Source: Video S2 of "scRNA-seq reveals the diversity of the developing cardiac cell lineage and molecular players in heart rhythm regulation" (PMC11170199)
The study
The authors profile single cells from zebrafish hearts at 48 and 72 hours post-fertilisation (hpf), pick candidate genes from the data, and test them by CRISPR/Cas9 knockout directly in the injected (F0, genetically mosaic) embryos.

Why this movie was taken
To compare heartbeat in a colec10 knockout embryo and a control. Knockouts were injected at the one-cell stage with Cas9 and three guide RNAs against colec10; the study's controls were uninjected siblings or embryos injected with a scrambled guide. The frames show two whole living embryos, one above the other, in greyscale transmitted light with no fluorescent marker visible. Embryos were treated with PTU to block pigment. No labels are printed, so which embryo is the knockout is not known, nor which control was used. Exact age (the study measured heart rate at 48 and 72 hpf), frame interval and scale are not given for this movie.

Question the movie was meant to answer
How does the heartbeat rate of a colec10 CRISPR-injected embryo compare with that of a control embryo?

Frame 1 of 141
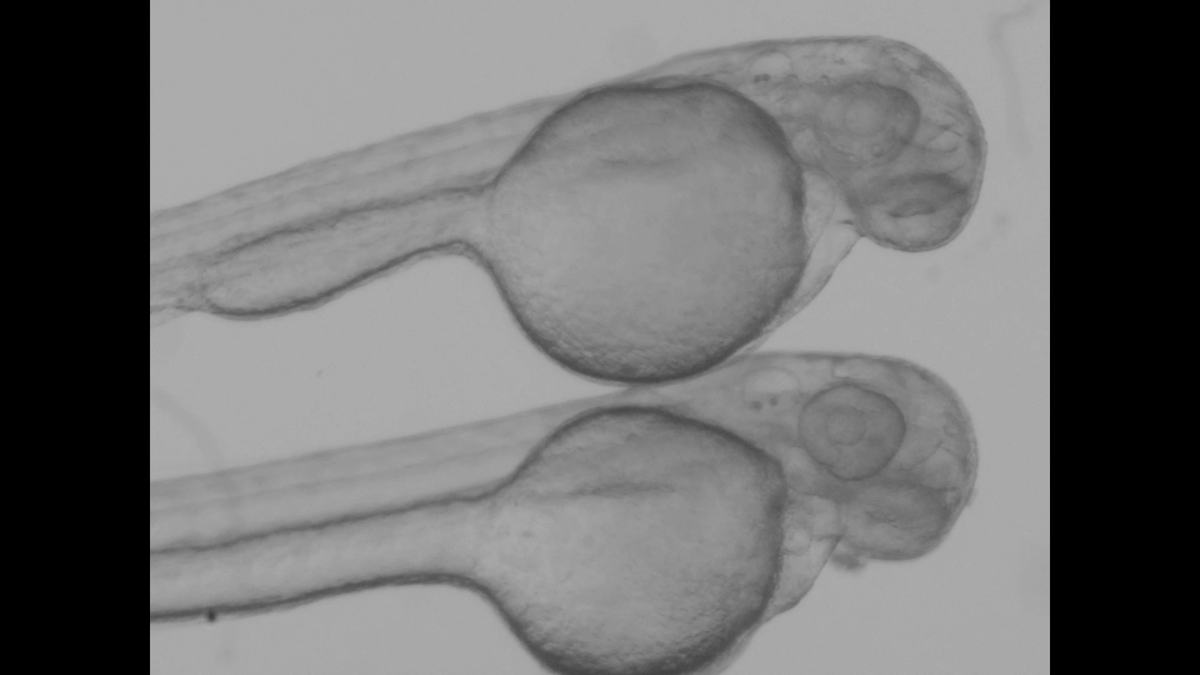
Each embryo's heart hangs in the fluid-filled pericardial cavity between the yolk and the underside of the head. At this age it is a looped two-chambered pump. From other work, pacemaker cells at the venous inflow start each contraction (PMC3473062); the impulse spreads through the atrium, pauses at the atrioventricular canal and then triggers the ventricle, sending blood toward the gill arches and trunk. Zebrafish embryos can survive for days without circulation (PMC7554775), so even a badly slowed heart would not kill them quickly.

The experiment asks whether losing colec10, which encodes a secreted collectin (a sugar-binding lectin), changes the pacing rate. F0 knockouts are mosaic, so any effect could be partial.

Both embryos look grossly well formed, with lensed eyes, an ear vesicle holding two otoliths (clearest in the lower embryo), and straight trunks. The large yolk and tucked head suggest roughly 48 hpf. In the lower embryo, a rounded heart wall lies against the yolk. The upper embryo is rolled, exposing both eyes, yet its heart can still be made out as a long, thin-walled tube along the front of the yolk. Neither pericardium is obviously ballooned, so there is no clear sign of severe heart failure. A single frame cannot show rate, or which embryo is the knockout.

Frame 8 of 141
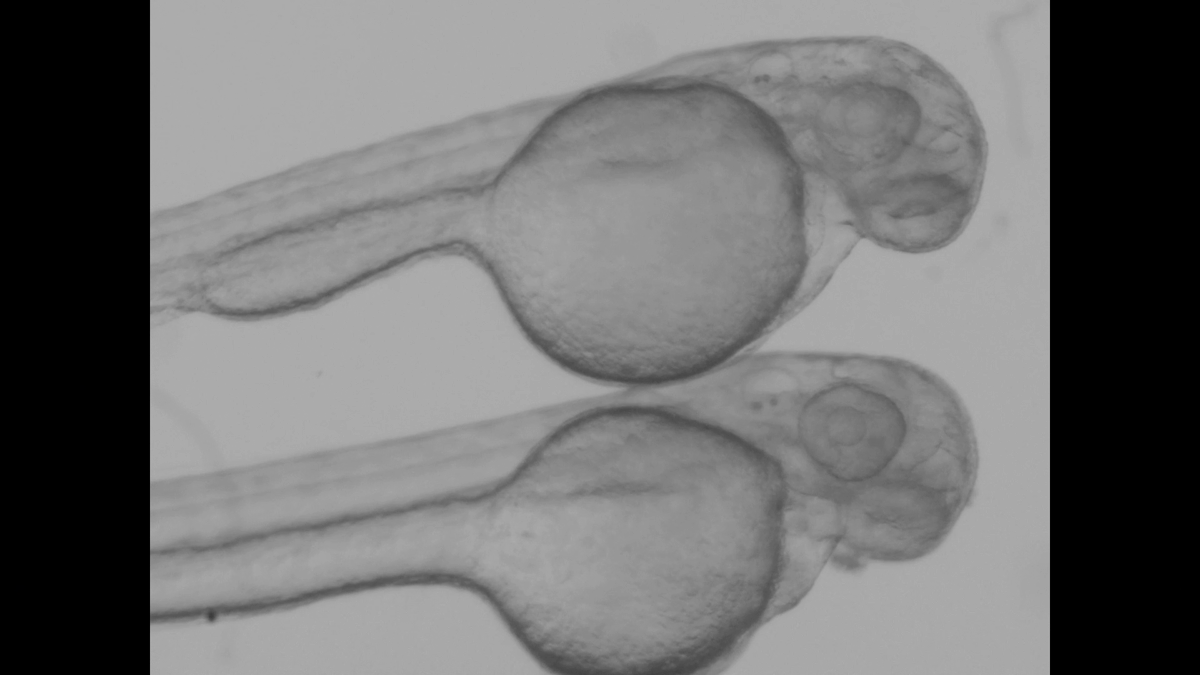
The lower embryo's heart contracts in its dorsal part while its ventral part fills. At the start a rounded wall bulges low beside the yolk. It rises toward the hindbrain over the next few frames as the dorsal chamber shortens, and the space beneath it grows darker and grainier by frame 8. Speckles on the yolk surface, probably blood cells, move at the same time. The eye and otoliths hold still, so this is the heart's own movement.

The dark grain in the ventral space is therefore probably incoming blood, making that chamber the atrium and the dorsal, shortening one the ventricle. Venous blood would reach the atrium from the yolk, at its ventral end. Between heart and head, the pale patch does not change, so it is fluid or tissue beside the heart.

The upper embryo's heart is also beating. Its dorsal chamber bulges away from the yolk at frame 1 and has drawn in by frame 8, while the ventral chamber swells from a narrow, creased profile into a rounded one. That alternation is what a ventricle emptying as its atrium refills would give. No full cycle has been seen yet, so the rates cannot be compared.

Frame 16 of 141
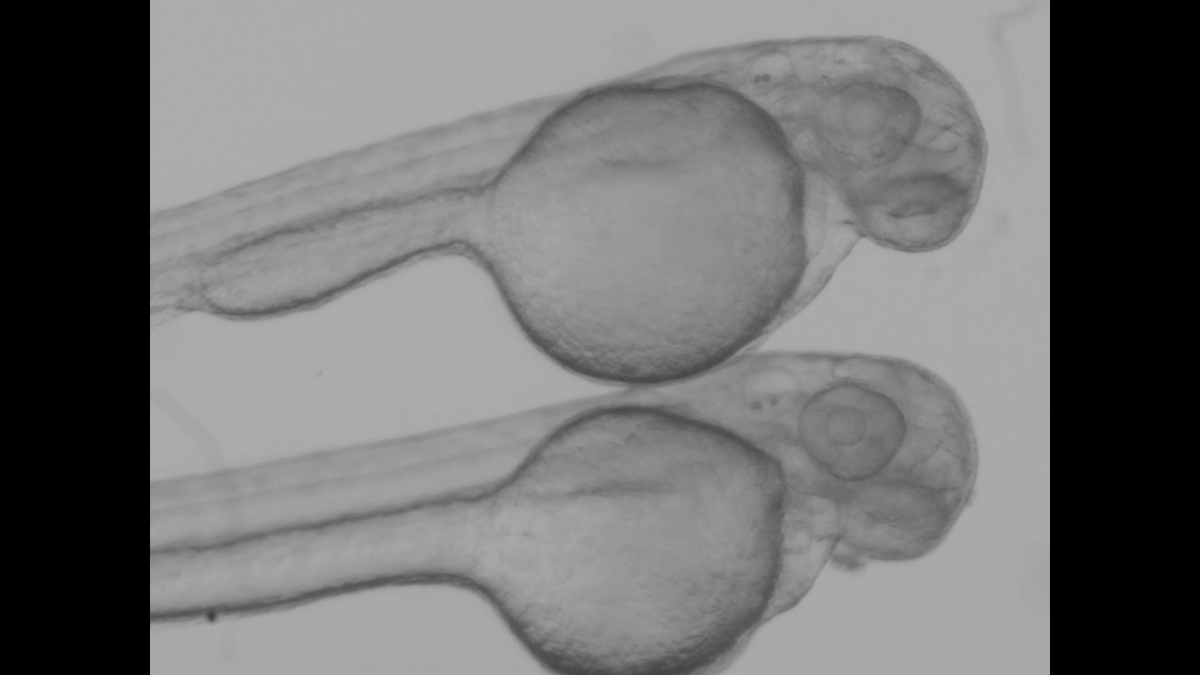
The lower embryo's heart moves blood from its ventral chamber, probably the atrium, into its dorsal one, probably the ventricle. The dark, grainy ventral space clears from about frame 9 to frame 13. As it clears, the dorsal part darkens and a rounded lower wall drops quickly into view beside the yolk, lowest at about frames 14 and 15. The fast drop is the ventricle being filled by atrial contraction, since passive refilling alone would hardly coincide with such an abrupt clearing of the chamber below.

By frame 16 the wall has just begun to rise, so ventricular contraction follows the start of atrial emptying by about six or seven frames. Speckles on the yolk start to stream again at the same moment, as expected if the relaxing atrium draws in venous blood. The filled ventricle was also seen in the first frame, so one beat may last about 15 frames.

The upper heart is at rest through this interval. Its ventral chamber stays rounded and its dorsal wall hardly moves, so it has not yet begun another beat while the lower heart has run through atrial emptying and started ventricular contraction. Its rhythm already looks slower.

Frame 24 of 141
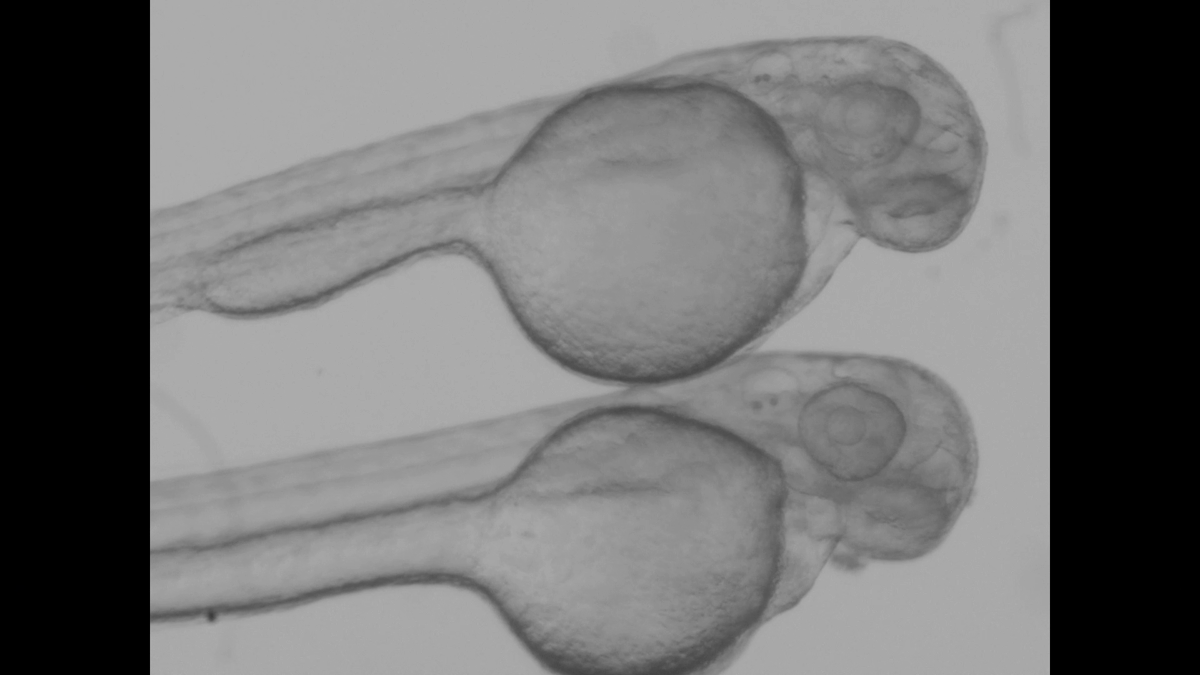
The lower embryo's ventricle (probable identity of the dorsal chamber) ejects its blood, and the atrium below it refills. The rounded lower wall rises from frame 16 and is no longer distinct by about frame 22. In the same frames the ventral space fills with dark grain that is densest near the end, and speckles stream over the yolk toward it. The space below the ventricle is thus the filling atrium, and blood returning across the yolk is its supply.

The stream slows as the ventricle finishes shortening. A relaxing atrium, helped by the ventricle pulling the atrioventricular boundary away from the inflow, would draw blood in this way.

The upper heart rests until about frame 21 and then starts a new beat. Its ventral chamber, probably the atrium, begins to narrow at about frame 22, and by frame 24 the dorsal chamber has swelled away from the yolk. Blood is probably being pushed from atrium to ventricle. The previous such swelling was already present at frame 1, so the upper heart's cycle is clearly longer than the lower one's, though one return cannot give a firm value.

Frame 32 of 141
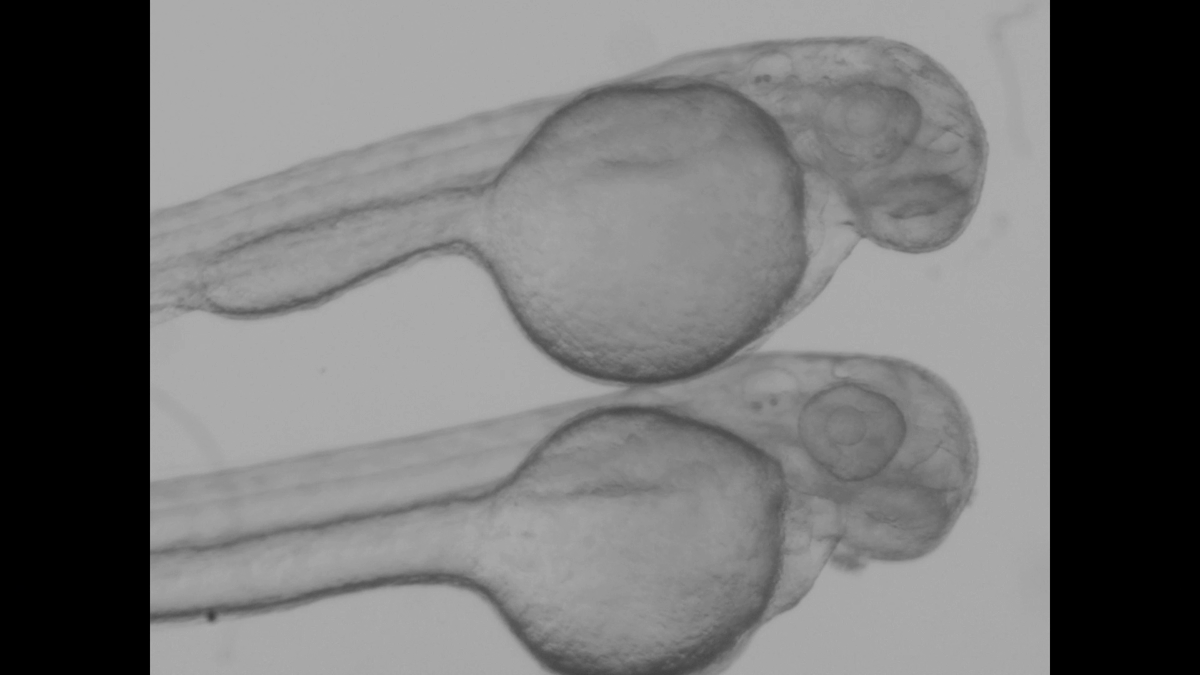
The lower embryo's heart completes another transfer from atrium to ventricle. The dark grain in the ventral chamber clears from about frame 25 to 28 while the ventricle's rounded lower wall drops beside the yolk and its dorsal part darkens. The wall is lowest at about frames 29 and 30 and has begun to rise by frame 32, when speckles again stream over the yolk. The filling comes about 15 frames after the previous one, suggesting a fairly steady pacemaker.

The upper heart makes its own beat here, and both chambers can be followed. Its ventral chamber, probably the atrium, is squeezed into a narrow, creased strip along the yolk at about frames 26 to 28. The dorsal chamber, probably the ventricle, bulges most at about the same time. It then draws in, while the atrium opens again into a rounded profile. One impulse therefore still drives atrium first and ventricle second.

The upper ventricle was in the same bulging state at frame 1, about 26 frames earlier. One upper beat thus lasts about 26 frames against about 15 in the lower heart, so the upper heart is beating more slowly, although this rests on a single upper interval.

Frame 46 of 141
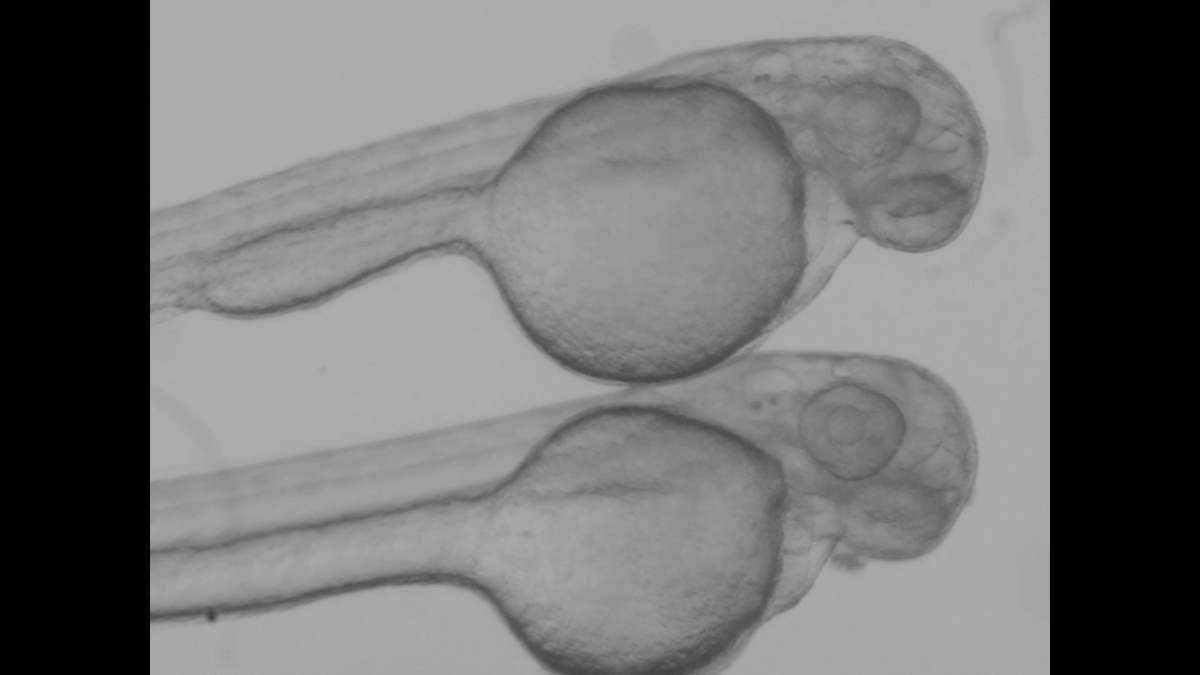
The lower embryo's heart completes about one more beat and returns to nearly the same phase, with its ventricle filled at both ends of the interval. The ventricle's rounded lower wall rises until about frame 37 while the atrium beneath it darkens with blood, darkest at about frame 40. The atrium then clears abruptly, and by frame 44 the wall has dropped back beside the yolk. A filling about 15 frames after the last fits a steady pacemaker.

The upper heart spends most of these frames at rest. Its ventricle finishes drawing in by about frame 35. From then on the atrium stays rounded and the dorsal wall only creeps slowly outward, as expected of a relaxed heart filling passively. No contraction begins before frame 46.

The two hearts therefore differ in how long they pause. The lower heart starts a new beat almost as soon as its ventricle has finished shortening, whereas the upper heart waits more than ten frames. A longer wait between otherwise complete beats points to slower pacing, although a slow pacemaker cannot be told apart from failed exit of the impulse from it.

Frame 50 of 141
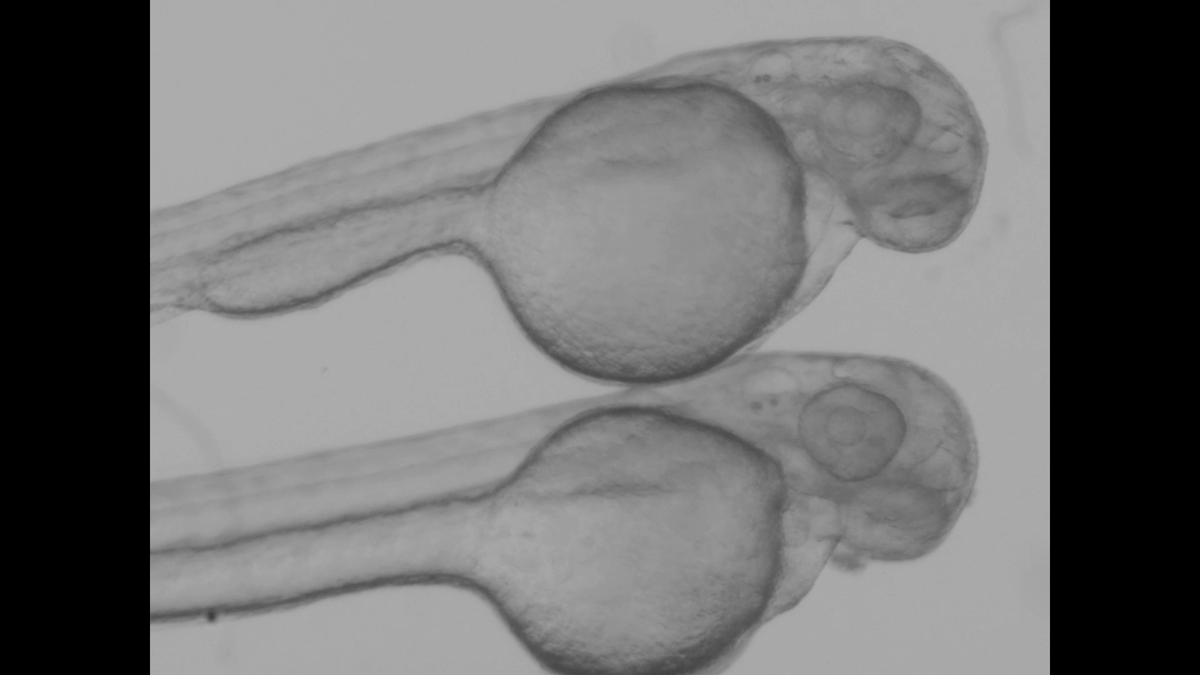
The lower embryo's ventricle (probable identity of the dorsal chamber) is contracting. Over these four frames its rounded lower wall draws up toward the hindbrain and its clear interior turns grainy, probably because the wall thickens and folds as myocytes shorten and the remaining blood cells crowd together. The space beneath is the atrium starting to refill, and speckles stream across the yolk toward it during the same frames. The yolk edge and eye keep their positions, so the body is not moving.

The ventricle was also filled and about to contract at frame 16, about 30 frames earlier, which matches two cycles of roughly 15 frames.

The upper heart ends its long rest. Between about frames 48 and 50 its ventral chamber, probably the atrium, begins to narrow and its dorsal chamber, probably the ventricle, swells away from the yolk. This is atrial contraction filling the ventricle, and it starts about 27 frames after the previous onset near frame 22. The upper interval therefore repeats at close to its first value. With two intervals in hand, the upper heart is beating at a little over half the lower heart's rate.

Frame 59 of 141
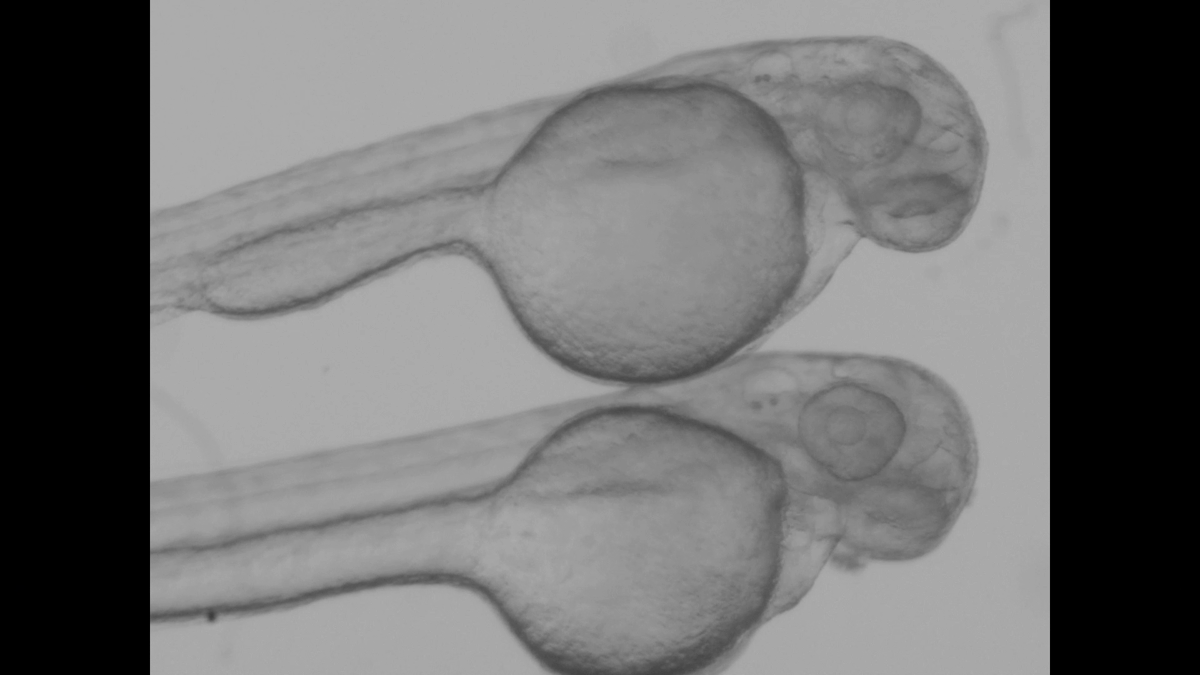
The lower embryo's heart finishes one ventricular contraction and starts the next filling. Its grainy ventricle keeps shortening until about frame 53, while the ventral chamber, probably the atrium, darkens with blood and is darkest at about frame 55. From frame 56 the atrium clears, and by frame 59 a pale space with a rounded lower edge has opened below the creased dorsal part beside the yolk. This is the ventricle taking in atrial blood, about 15 frames after the previous filling near frame 42, so the creases are probably folds of a ventricular wall that is just being stretched.

The upper heart passes through its active phase. Its atrium is squeezed to a narrow, creased strip along the yolk at about frames 53 to 55, with the ventricle bulging most at about the same time. The ventricle then draws in, and by frame 59 the atrium is rounded again. Each upper atrial contraction is still followed by a ventricular one, so there is no sign of conduction block between the chambers. The slower upper rate therefore applies to the whole heart.

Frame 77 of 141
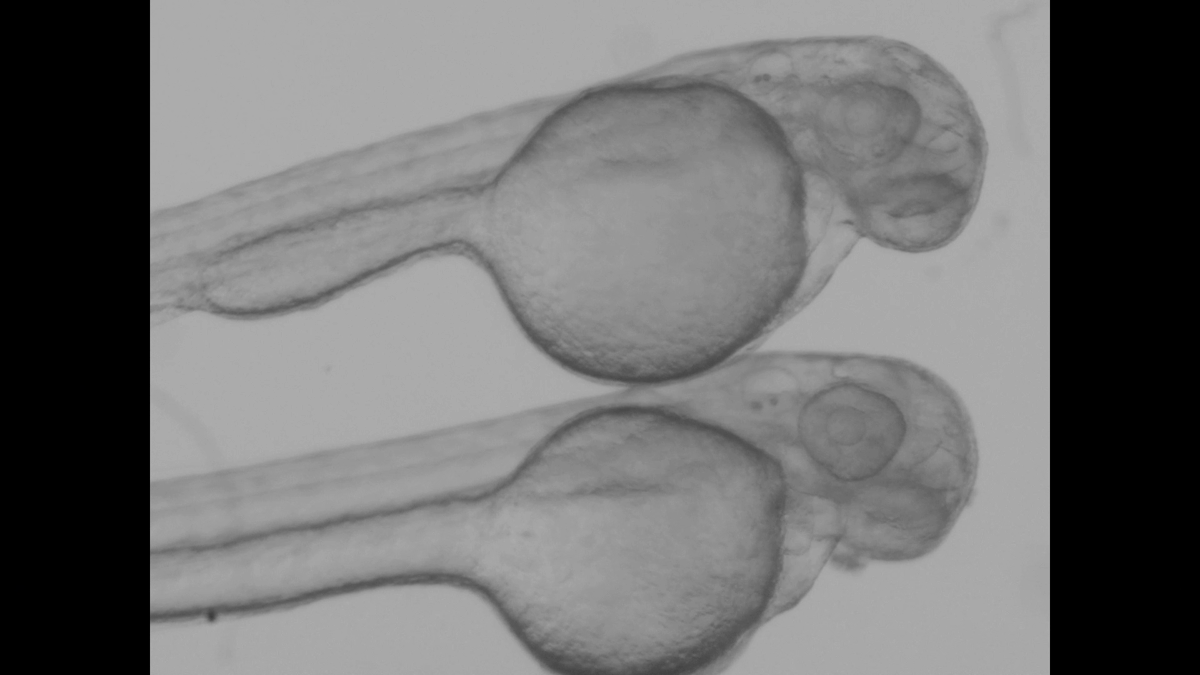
The lower embryo's heart completes one more cycle and ends with its ventricle full. The ventricle opens into a rounded outline beside the yolk by about frame 61. It then draws up and becomes grainy until about frame 68, while blood streams over the yolk and darkens the atrium beneath. The atrium clears from about frame 71 and the ventricle is full again by frame 75, with its wall just starting to rise at frame 77. The fillings follow each other at about 15 frames, with no missed beat.

The fast opening over about four frames reflects the atrium driving blood into a relaxed ventricle, whereas the ventricle takes about twice as long to draw up.

The upper heart rests from about frame 62 to frame 74, its atrium rounded and its dorsal wall nearly still. At about frame 75 it begins another beat. The atrium narrows, and by frame 77 the dorsal chamber has swelled away from the yolk. This onset comes about 26 frames after the one near frame 49. The upper rhythm is thus slow but regular, which fits a pacemaker firing at a lower rate better than one that skips occasional beats.

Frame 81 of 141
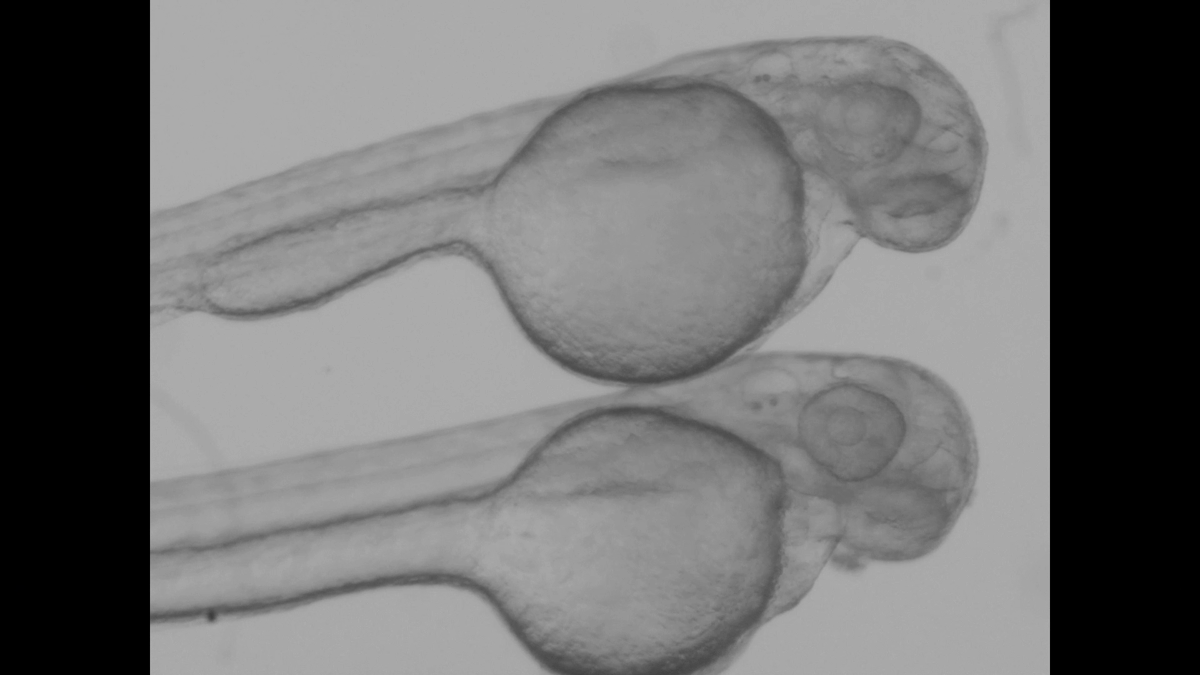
The lower embryo's ventricle (probable identity of the dorsal chamber) contracts again. It starts full, with a rounded lower wall beside the yolk, and by the end the wall has drawn up toward the hindbrain and is creased. The atrium beneath it begins to darken, and speckles stream strongly over the yolk toward it, so atrial refilling accompanies ventricular emptying. The same full-to-emptying change ran from frame 46 to frame 50, 31 frames earlier, which fits two cycles of about 15 frames.

Small bead-like bumps along the front edge of the yolk look more distinct at the end. They may be blood cells on their way into the atrium, but no single cell can be followed.

The upper heart is in the middle of its beat and moves strongly. Its atrium collapses from a smooth, pale profile at frame 77 to a narrow, creased strip along the yolk by about frame 80, while the ventricle stays swollen and its outer wall becomes a long oblique line toward the head. Ventricular contraction is only just starting at frame 81, so a clear delay separates the two chambers in this heart too.

